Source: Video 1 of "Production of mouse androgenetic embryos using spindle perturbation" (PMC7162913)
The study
The authors activate mouse oocytes arrested at metaphase of the second meiosis, with strontium or by in vitro fertilization, and test how nocodazole, a microtubule-destabilizing drug, affects the meiotic spindle and the division that follows.

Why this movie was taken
It is an early comparison of two culture dishes. Both oocytes are in nocodazole-free activation medium under mineral oil. On the right, the same oil-covered dish also holds a separate drop containing nocodazole (25 µg/ml in the text); on the left it does not. Injected mRNAs label chromosomes (Histone H2B-mRFP1, magenta) and microtubules (EGFP-alpha-tubulin, green). Imaging is by spinning disk confocal (methods: 16 planes, 1 µm apart). There are 7 frames. Each panel has its own clock (hr : min): left 00:00 to 00:54, right 00:27 to 01:21, so about 9 min per frame if evenly spaced. The zero point of the clocks is not stated. No scale bar is visible in the frames supplied.

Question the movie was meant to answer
Do chromosomes and microtubules behave differently after activation when a nocodazole drop shares the dish, and if so, how?

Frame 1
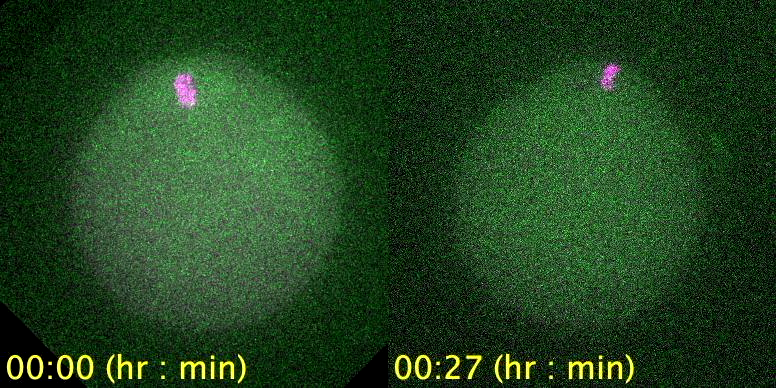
Each cell is a mouse oocyte held at metaphase II, with its chromosomes gathered on a small spindle under the cortex. From other work, cytostatic factor, acting through Emi2, restrains the APC/C and keeps cyclin B and securin high [PMC1794241]. Strontium or sperm triggers calcium rises that lead to Emi2 destruction; securin and cyclin B are then degraded, sister chromatids separate, and the spindle rotates so that one set leaves in the second polar body. Separation, rotation and midzone assembly all depend on microtubules. The test is whether nocodazole, a small hydrophobic molecule, can reach an oocyte in drug-free medium, presumably through the shared oil. In mouse oocyte culture nocodazole loses potency under oil, most simply because it dissolves into it [PMC10966923].

Both oocytes still look like metaphase: H2B marks one compact, undivided chromosome mass near the surface. Each mass is elongated roughly inward from the cortex, as expected for a plate seen edge-on with its spindle lying parallel to the surface. Tubulin is mostly diffuse, consistent with a large soluble pool, but the control has a weak enrichment flanking its plate, as a metaphase spindle would give. The oocyte sharing the dish with nocodazole shows no comparable enrichment, though with signal this noisy that does not establish microtubule loss. Its surface already domes about 5 µm over the chromosomes (assuming a 75-80 µm egg), probably the actin-rich cortex that chromatin induces; the control has no such dome. The 27-minute clock offset, with zero undefined, also means the cells may not be at the same stage.

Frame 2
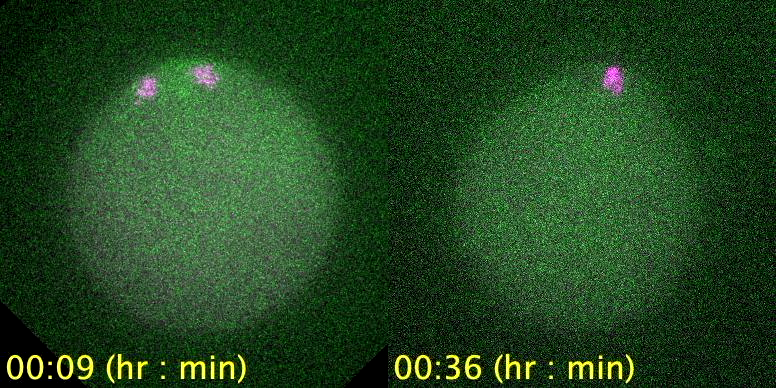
The control oocyte has entered anaphase II: its single plate has become two H2B-marked sets of sister chromatids within one 9-minute interval, so APC/C has presumably been released, securin destroyed and separase has cut the remaining cohesin. Both sets lie close under the cortex, so the spindle axis is still roughly parallel to the surface and rotation has not clearly begun. Tubulin is now enriched between them, as expected for microtubules of the central spindle pushing the sets apart. If the egg is about 75-80 µm across, as is typical, they are already some 15-17 µm apart.

The oocyte sharing its dish with nocodazole still has one chromosome mass, now broader but no shorter, under the same domed surface and with no visible spindle. More H2B signal is collected from the mass than before, so it has probably tilted or come into focus rather than become disorganized. Its failure to separate fits microtubule loss, perhaps with checkpoint delay, but later or failed activation remains possible.

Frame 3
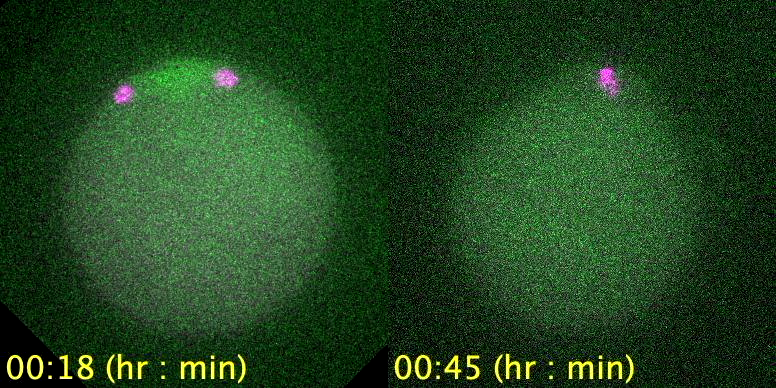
The control oocyte is now elongating its anaphase II spindle. The two sister chromatid sets have moved from about 17 to about 30 µm apart (assuming a 75-80 µm egg), roughly 1.4 µm per minute. Tubulin between them has grown into a broad, brighter lens against the cortex, so the central spindle is gaining microtubules as it lengthens. In other cells, PRC1 bundles these antiparallel microtubules while kinesins slide them apart; that is probably the driving force here. Each chromatid set is also more compact. Both still lie under the cortex with their axis almost unchanged, so rotation has not begun, and no cleavage furrow is clear.

The oocyte sharing its dish with nocodazole still has one undivided chromosome mass, now uneven, with a dense part nearest the surface and a fainter tail reaching inward. No tubulin gathers beside it. The mass is probably tilting or loosening rather than separating. This strengthens the case for microtubule loss, though failed or late activation could also explain the missing anaphase.

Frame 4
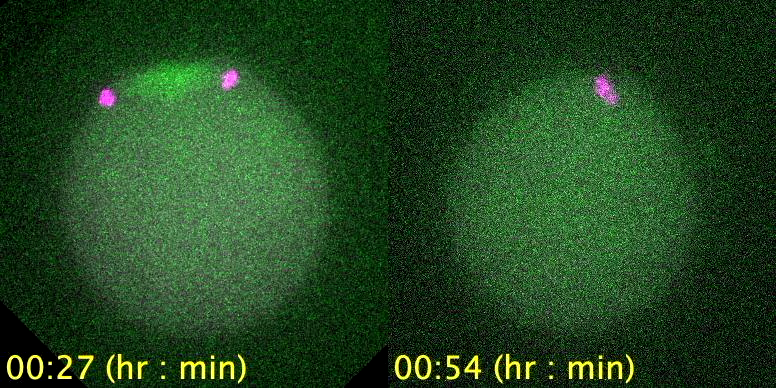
The control oocyte is still elongating its anaphase II spindle, but more slowly. The chromatid sets have moved from about 30 to 35 µm apart (same assumed egg size), roughly half the previous speed, as expected for late anaphase. Tubulin is now brightest midway between the sets and fades toward each of them, so microtubules are probably concentrating in an overlapping midzone. In other cells, such a midzone recruits centralspindlin and the RhoA activator Ect2 to position the furrow. The spindle axis has barely turned: both sets remain beneath the cortex, with no clear furrow or polar body bulge.

The oocyte sharing its dish with nocodazole is lowering the dome of cortex over its chromosomes. The dome has dropped from about 7 to 4 µm above the round outline of the egg, and the single, oblique mass has moved inward with it by a similar amount. A relaxing actin-rich cortex would do this, though the egg may also have tilted. The inner end of the mass is now more evenly labelled, so the earlier "tail" was probably tilt or focus rather than progressive loosening. The persistent lack of both separation and a visible spindle fits microtubule loss, but failed activation is not excluded.

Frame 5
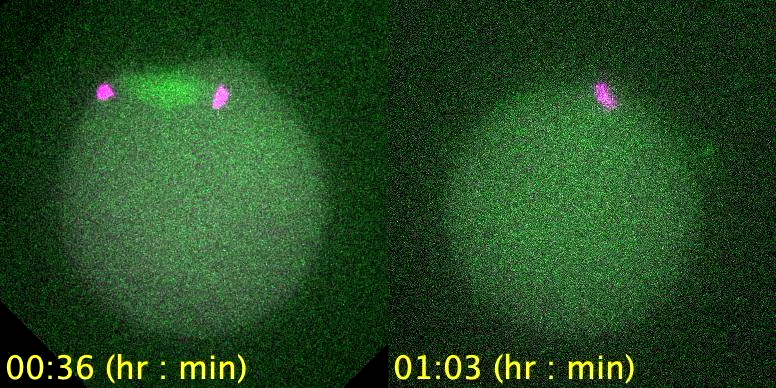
The control oocyte has stopped elongating its spindle and begun to rotate it. The chromatid sets are no farther apart (about 33 µm now against 35, same assumed egg size; a tilt out of plane would shorten this), but their axis has swung roughly 10°. One set stays at the cell edge, while the other now lies about 12 µm below the surface, so the two ends are no longer equivalent. Whole-cell rolling could turn the axis, but would not by itself bury one set. The surface over the midzone dips by about 3 µm between a bulge beside each set, probably the first sign of a one-sided furrow. In other work on mouse eggs, RhoA-driven ingression beside the central spindle opposes chromatin-induced Cdc42 signalling that holds each set near the cortex, and a small imbalance releases one set inward [PMC8448345]. That may be happening here. Tubulin remains concentrated between the sets, so the midzone persists.

The oocyte sharing its dish with nocodazole has finished flattening the dome over its chromosomes and is now nearly round. The undivided mass has moved inward a further 2 µm or so and lies just beneath the surface, without a visible spindle. The egg is therefore not just a few minutes behind the control, and its cortex is changing shape without chromatid separation. Whether this marks exit from metaphase cannot be told without an activation marker.

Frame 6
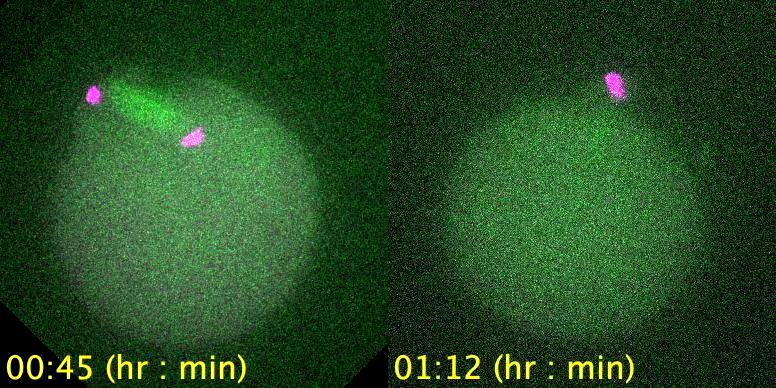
The control oocyte is now clearly rotating its anaphase II spindle: one chromatid set sinks about 10 µm deeper (assumed egg size) while the other is carried 2-3 µm outward at the cell edge, swinging the axis another 20° or so. The sets remain about 31-32 µm apart, so the spindle turns as a unit without elongating. Tubulin stays enriched between them, and the outer half of the spindle lies in a growing bulge, probably the start of the polar body. The dip beside the midzone has deepened by another 2-3 µm, so the furrow is probably ingressing on the side where RhoA-driven contraction would push the inner set inward.

The oocyte sharing its dish with nocodazole has moved its whole undivided chromosome mass about 6 µm outward relative to the egg, to or just beyond the visible cytoplasm edge. The cortex on either side has sunk 2-3 µm below the egg's round outline, so a small protrusion now stands out around the mass. Chromatin-driven cortical actin is probably raising it; in other work, activated mouse eggs form this protrusion even with the spindle disrupted by nocodazole [PMC3179692]. Faint tubulin signal beneath the mass is near the noise. The move is compatible with activation but does not prove it, because goat eggs treated with a microtubule inhibitor alone raise similar protrusions around their chromosomes [PMC2938347].

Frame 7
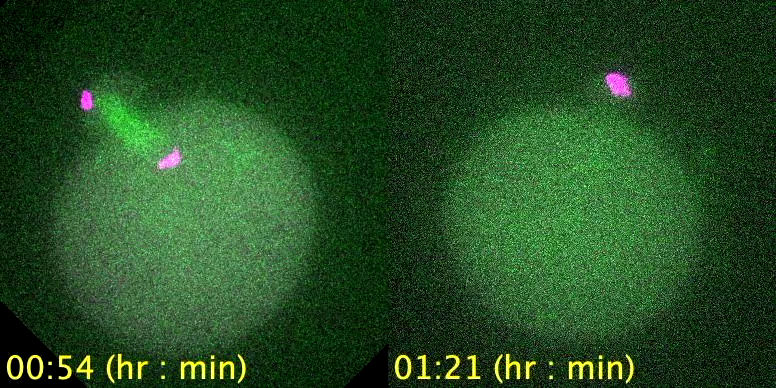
The control oocyte is nearing the end of spindle rotation and is beginning to extrude its second polar body. The outer chromatid set is carried about 3 µm farther out (assumed egg size), while the inner set sinks only 2-3 µm deeper and swings about 7 µm sideways beneath it, so most of the deepening is over. The axis turns about 12° further and now lies within roughly 20° of perpendicular to the surface. The outer half of the spindle lies in a clear protrusion, with a notch beside the tubulin-rich midzone, probably RhoA-driven furrow contraction. The midzone is not pinched, so cytokinesis is incomplete.

The oocyte sharing its dish with nocodazole keeps one undivided mass, now standing beyond the main cytoplasm. A dim cap of tubulin signal, weaker than the cytoplasm but slightly above background, surrounds the mass, so it probably sits in a small protrusion that contains little cytoplasm. The cortex has sunk 3-5 µm below the egg's round outline on both sides, setting the protrusion off like a knob. A contractile ring at its base could do this, but nothing here labels one, and the protrusion has not separated. With no visible spindle, nothing carries a set inward, so pinching here would discard every chromosome. The contrast fits drug transfer through oil, but one egg per dish, and no direct activation marker, cannot prove it.

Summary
A mouse egg completes meiosis II by splitting its sister chromatids on a cortical spindle, then turning that spindle so one set leaves in a small polar body. The control egg did most of this in 54 minutes. At 00:00 it held one metaphase-like chromosome mass flanked by weak tubulin enrichment. By 00:09 it had two sets, and by 00:27 these lay about 35 µm apart (assuming a 75-80 µm egg) with tubulin concentrated in the midzone between them. Elongation then stopped. At 00:36 a shallow dip appeared over the midzone as one set began to sink inward while the other stayed at the surface. By 00:54 the spindle was within about 20° of perpendicular to the surface, its outer half in a protrusion beside a notch. Polar body extrusion had begun but was not complete.

The egg sharing its dish with nocodazole never showed a spindle or separated chromatids, but its cortex changed shape. A dome about 5-7 µm high covered its single mass at first, sank at 00:54 and was gone by 01:03, leaving a nearly round egg. By 01:12 the mass had moved about 6 µm outward, and by 01:21 it stood in a dim protrusion with the cortex sunken on both sides, probably actin-driven.

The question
Partly answered. The two eggs clearly differ: the control builds a midzone, separates its chromatids and rotates its spindle (left clock 00:09-00:54), whereas the other shows no spindle and moves its chromosomes outward undivided (right clock 00:27-01:21). The clock offset does not explain this, because at matching clock times, 00:27 to 00:54, only the control has divided. Microtubule loss through drug carried in the oil is the simplest reading, and in other work nocodazole appears to partition into oil [PMC10966923]. The same study's movies of eggs placed directly in 0.08 µg/ml nocodazole also show an undivided mass leaving in a protrusion. The movie alone cannot prove drug transfer: there is one egg per dish, no drug measurement and no activation marker, the tubulin signal is noisy, and the second egg is already without a visible spindle in its first frame.

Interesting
First, an undivided chromosome mass moves outward without a visible spindle (right clock 01:12-01:21), after the dome above it has flattened (00:54-01:03). An egg directly in nocodazole, in the same study's anillin movie, follows the same order, and its anillin gathers beneath the mass as the protrusion returns. The movement is clear; that a similar ring acts here is a guess. Test by imaging anillin or myosin II with F-actin in the shared dish, with Cdc42 or RhoA inhibition, and follow whether the protrusion pinches off.

Second, that mass stays together for 54 minutes. In other work, nocodazole breaks up the metaphase II array into chromosome clusters along the cortex [PMC3690527], so drug exposure may have been brief or low, or short microtubules may remain. In the study's 0.08 µg/ml movies the mass also stays together, and streaks of PRC1, a microtubule bundler, form among its chromosomes. Moderately sure, since tilt and focus affect its shape. Test by high-resolution tubulin immunostaining across drug doses and exposure times.

Third, the control spindle rotates only after elongation stops, just as the cortex dips over its midzone (left clock 00:27-00:45). Reaching full length, or building a midzone that activates RhoA, may trigger symmetry breaking; in other work, blocking RhoA recruitment there stops rotation [PMC8448345]. The order is fairly clear, causation unknown here. Test with RhoA reporters, faster imaging, and partial kinesin inhibition to limit elongation.

